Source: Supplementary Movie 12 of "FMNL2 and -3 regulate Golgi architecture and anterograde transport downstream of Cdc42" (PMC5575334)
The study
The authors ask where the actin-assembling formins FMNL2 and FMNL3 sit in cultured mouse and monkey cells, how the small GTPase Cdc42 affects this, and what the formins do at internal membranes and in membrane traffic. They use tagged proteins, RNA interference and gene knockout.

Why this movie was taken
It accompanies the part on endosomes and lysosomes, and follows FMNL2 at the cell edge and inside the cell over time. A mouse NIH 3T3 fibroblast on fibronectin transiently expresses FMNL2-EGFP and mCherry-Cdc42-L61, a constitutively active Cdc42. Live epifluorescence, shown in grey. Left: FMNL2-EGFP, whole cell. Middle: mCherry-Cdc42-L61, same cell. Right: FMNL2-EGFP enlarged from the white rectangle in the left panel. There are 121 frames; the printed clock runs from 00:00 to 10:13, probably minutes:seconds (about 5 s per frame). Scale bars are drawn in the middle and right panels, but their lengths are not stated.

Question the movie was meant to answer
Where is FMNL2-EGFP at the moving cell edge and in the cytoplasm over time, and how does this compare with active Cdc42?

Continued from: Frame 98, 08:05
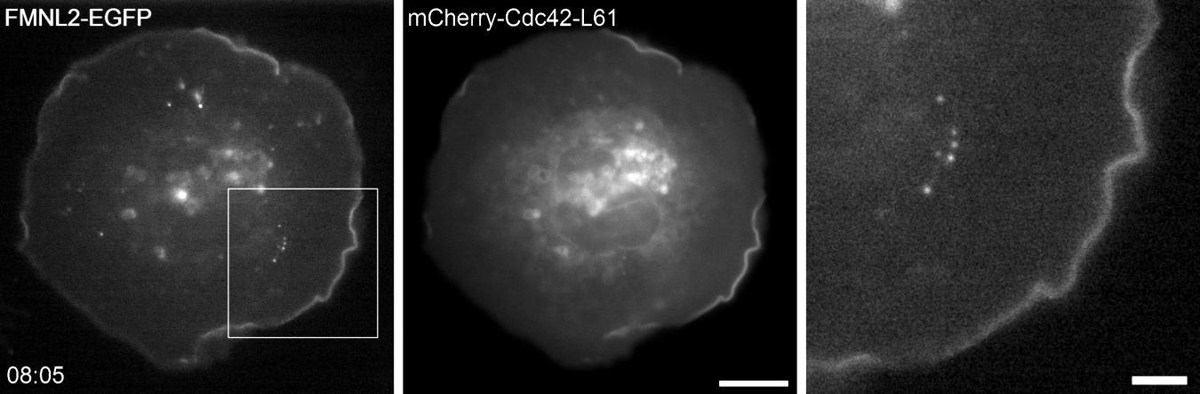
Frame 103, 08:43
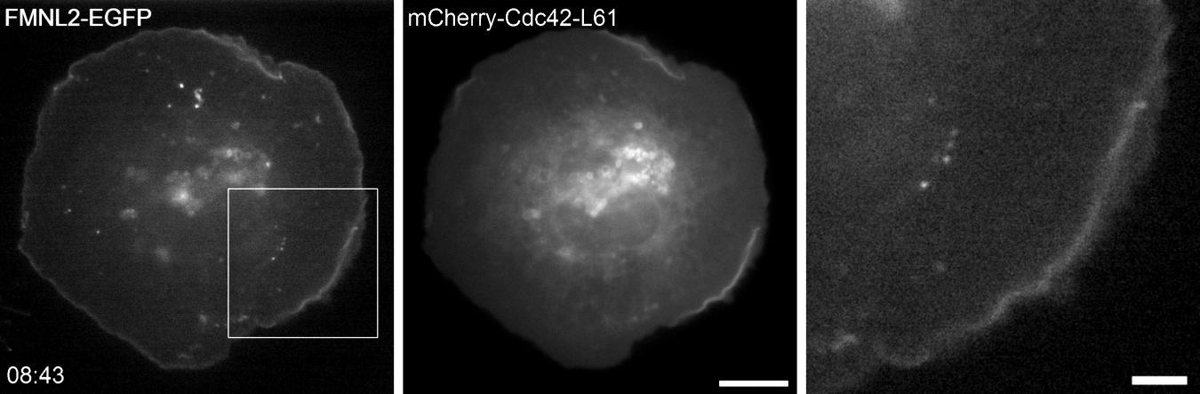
The cell is relaxing the buckle facing the enlarged region over lamellipodium that has stayed in place. From 08:10 the upper part of the FMNL2 line ends in a blurred free tip with veil outside, and the kink rounds off. By 08:43 the line is nearly straight: the former kink lies about half a local scale bar further in, the bow above has flattened outward, and a broad, faint FMNL2 margin is visible past most of it. The outermost limit of the Cdc42-L61 haze has hardly moved since 08:05, so this margin is probably the old veil coming into clearer view, not newly built. Cdc42-L61 still marks the inner line. My anchored-kink reading looks doubtful; much of this line was probably a movable fold. Most of this falls in an 18-second jump in the clock, so the exact order is unknown, and a possible focus shift makes brightness unreliable.

The upper flank also shows a weak margin outside its crumpled line. On the lower flank the fold condenses by 08:25 into a compact patch carrying both proteins inside a faint lobe of edge. By 08:43 it has become scattered FMNL2 fragments, and weak Cdc42-L61 spots match several of them, so fresh ruffle remnants here keep some active Cdc42. The older puncta stay separate, though the uppermost nearly vanishes.

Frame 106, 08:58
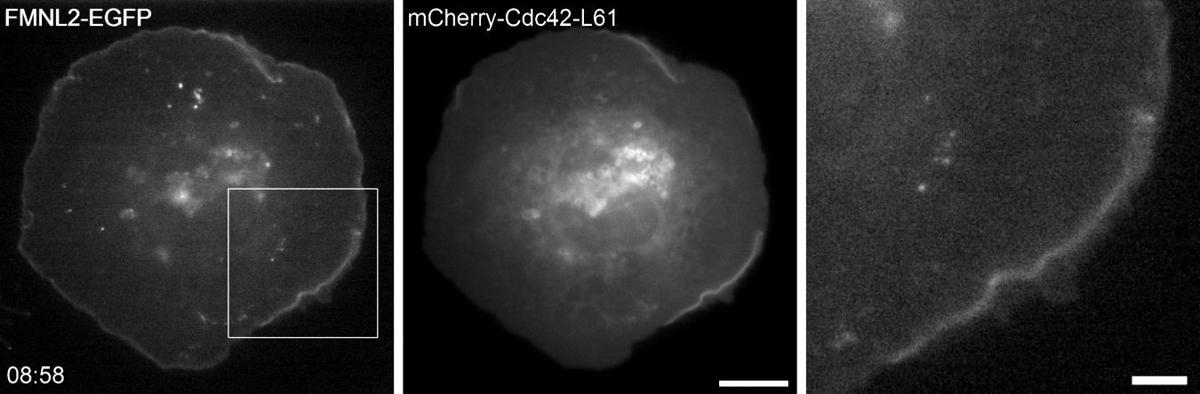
The cell is refolding the lower half of the margin facing the enlarged region while smoothing the upper half. Below, the FMNL2 line draws inward by up to about 0.4 of the local scale bar and sharpens into two kinks, and Cdc42-L61 follows the same wavy path. A small, faint FMNL2 lobe is left outside this line. Its outer limit hardly moves, so it is exposed mainly because the fold withdraws, probably with retrograde flow, and need not mean new actin assembly. Beside the lobe the boundary itself draws in slightly.

Above, the FMNL2 line broadens and shifts outward toward a margin that barely moves, as a ruffle relaxing onto its sheet would do. Along the middle, the gap between line and margin mostly closes, so the veil seen at 08:43 remains only in places.

The older puncta hold position. The second spot beside the middle one is a faint punctum that was already nearby, so this is close approach rather than separation. The uppermost briefly brightens, so its near-loss was probably focus rather than dissociation. On the lower flank, the FMNL2 fragments persist, and thin branching Cdc42-L61 strands now run among them, with only partial overlap.

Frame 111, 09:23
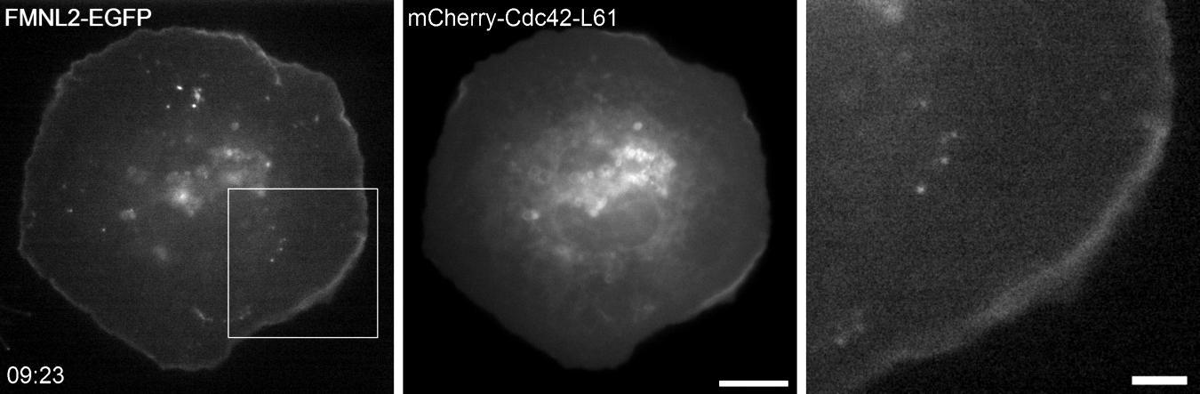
The cell is unfolding the lower half of the margin facing the enlarged region and ending this refolding cycle. The kinks soften until about 09:13. By 09:18 the FMNL2 line has broadened into a diffuse band, now up to about a third of the local scale bar further out, which smooths further by 09:23. The outer edge of the faint lobe barely advances while this happens, so there the fold is probably settling onto lamellipodium already present; the margin on either side of it does creep outward by about a fifth of the bar. Cdc42-L61 dims and spreads along the same stretch, as expected if stacked membrane flattens, though reduced recruitment could add to this. Above, FMNL2 narrows at the margin by about 09:08, so the ruffle there has probably finished relaxing onto the edge.

On the upper flank the Cdc42-L61 line largely fades by 09:23 while a weaker FMNL2 line remains, again leaving the formin visible for longer. On the lower flank, one FMNL2 remnant has lengthened into a short rod, and a Cdc42-L61 strand runs along it, probably a shared tubule formed from folded membrane.

The older puncta stay in place, and the faint spot remains close beside the middle one.

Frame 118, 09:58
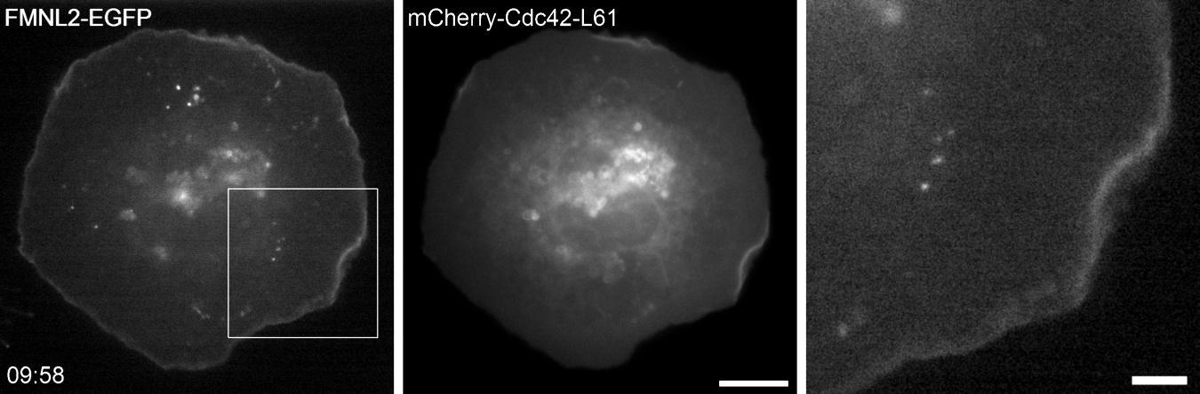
The cell is starting another fold in the margin facing the enlarged region while pushing out the stretch beside it. Until about 09:43 FMNL2 stays in a broad, weak band that spreads into the faint lobe, and Cdc42-L61 fades there, completing the earlier flattening. From 09:48 the middle of this margin draws inward, reaching about half a local scale bar by 09:58. FMNL2 sharpens along it and Cdc42-L61 reappears on the same line, again together with inward bending. A faint haze outside the line suggests a ruffle lifting over residual lamellipodium, though the outer boundary also retracts, by about a third of a bar.

The lower stretch instead advances by up to about a third of a bar with only weak FMNL2, so protrusion here does not need strong enrichment.

On the upper flank, the old ruffle line breaks into FMNL2 puncta. The brightest of them regains a clear Cdc42-L61 spot from about 09:48, while the smaller ones show little, and both proteins strengthen along the topmost edge. Fresh remnants thus differ in how much active Cdc42 they carry. Among the older puncta, the faint spot beside the middle one closes in until the two look like one elongated body, another possible docking or fusion; the others stay separate.

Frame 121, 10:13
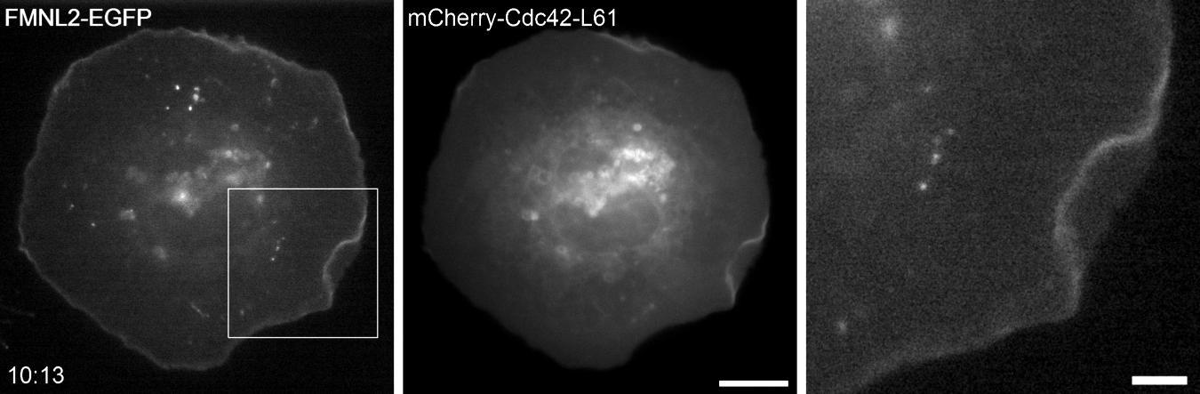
The cell is carrying one more ruffle back over a lamellipodium that stays spread. The middle of the FMNL2 line travels inward fairly steadily, by about 0.7 of the local scale bar in 15 seconds, and sharpens into a hooked fold. After the retraction up to 09:58, the faint outer margin now barely moves, so the veil between them widens to almost one bar: the fold has separated from the boundary. Retrograde actin flow or contraction probably drives it, while the upper end of the line stays close to the margin like a hinge.

Cdc42-L61 follows the same hook, with cytoplasmic haze in the veil, but dims along the middle by 10:13. Both proteins thus mark the moving fold far more than the stationary edge, either by selective retention or through stacked membrane.

The older puncta barely shift and carry no more Cdc42-L61 than a trace that channel bleed-through could explain. The newer remnants differ: the brightest punctum left by the upper-flank ruffle has a clear Cdc42-L61 spot, and the FMNL2 rod on the lower flank a faint strand. In this cell, active Cdc42 accompanies FMNL2 on folding edges and on some fresh remnants, but is not detectable with confidence on the long-lived spots.

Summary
The cell spreads by assembling actin at its edge. From other work, Cdc42-GTP releases FMNL2 from autoinhibition so that it can elongate filaments at the membrane [PMC4432619]. Here the edge cycled between extension, folding and relaxation, while the cell stayed disc-shaped and did not migrate. At 00:00 a line carrying FMNL2 and Cdc42-L61 lay behind a faint lamellipodial margin; it moved inward, broke up by 01:10 and left FMNL2 puncta by 01:55. Outside it, the margin facing the enlarged region crept forward by roughly half to one local scale bar by about 07:10, briefly denting on the way. A second large ruffle on the upper flank folded and broke up between about 04:50 and 06:40, as the lower flank also drew in. The margin facing the enlarged region then buckled (07:45), relaxed over its veil (08:43), refolded (08:58), flattened (09:23) and folded back again (10:13). Retrograde actin flow probably carries the folds, but actin was not imaged. Both proteins stayed on perinuclear membranes throughout. A group of FMNL2 puncta, apparently left by the first ruffle, persisted inside the cell and drifted slowly; two of them became one by about 04:55.

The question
The movie answers this partly. At the edge the answer is fairly clear: FMNL2 lines most of the perimeter, and Cdc42-L61 joins it mainly on its brightest stretches, which are often folding inward (00:00, 07:45, 10:13). Stacked membrane may brighten both, and slow protrusion proceeds with weak FMNL2 and no distinct Cdc42-L61 line (01:55, 02:55). Inside, both proteins concentrate in the perinuclear region. FMNL2 also marks scattered puncta: some fresh ruffle remnants and one moving punctum carry weak Cdc42-L61 (01:10, 01:55, 08:43, 10:13), while the long-lived spots show no more than a trace. The movie cannot identify these compartments without endosome or lysosome markers. Nor does it show that Cdc42-L61 causes FMNL2's location: in another movie of the study, a melanoma cell expressing FMNL2-EGFP without added Cdc42-L61 also shows edge and vesicle signal, but that is a different cell type with its own Cdc42.

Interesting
First, FMNL2 outlasts Cdc42-L61 on collapsing ruffles. On the first, Cdc42-L61 contrast falls from about three quarters of that of FMNL2 to a quarter by 01:10 and a seventh by 01:55; similar fading follows by 06:40 and 09:23, though a Cdc42-L61 spot can persist or reappear on a remnant (09:58). Its myristate or actin binding might hold FMNL2 there. I am fairly sure of the pattern but not the cause; TIRF with a membrane marker, and a non-myristoylated mutant, would test it.

Second, ruffle remnants condense into puncta that last for minutes (01:55 to 10:13). They could be endocytic vesicles that acquired FMNL2 from the edge; two puncta coalescing without coming apart favours membrane. Persistence is fairly sure; vesicular identity is a guess. Fluid-phase dextran with Rab5 and LAMP1 markers would test uptake and maturation, and photoconverting edge FMNL2 would test its origin.

Third, a ring-like Cdc42-L61 body extends a long tubule that forks and may break into spots (02:55 to 05:00), with only very faint FMNL2. Active Cdc42 may be insufficient to recruit FMNL2 strongly there. In macrophages, unclosed macropinocytic cups can turn into tubules that move along microtubules [PMC8203412], a possible parallel. I am sure of the tubule, less so of its fission. Simultaneous confocal imaging with sorting-nexin, Rab10 and microtubule markers, plus nocodazole, would help.

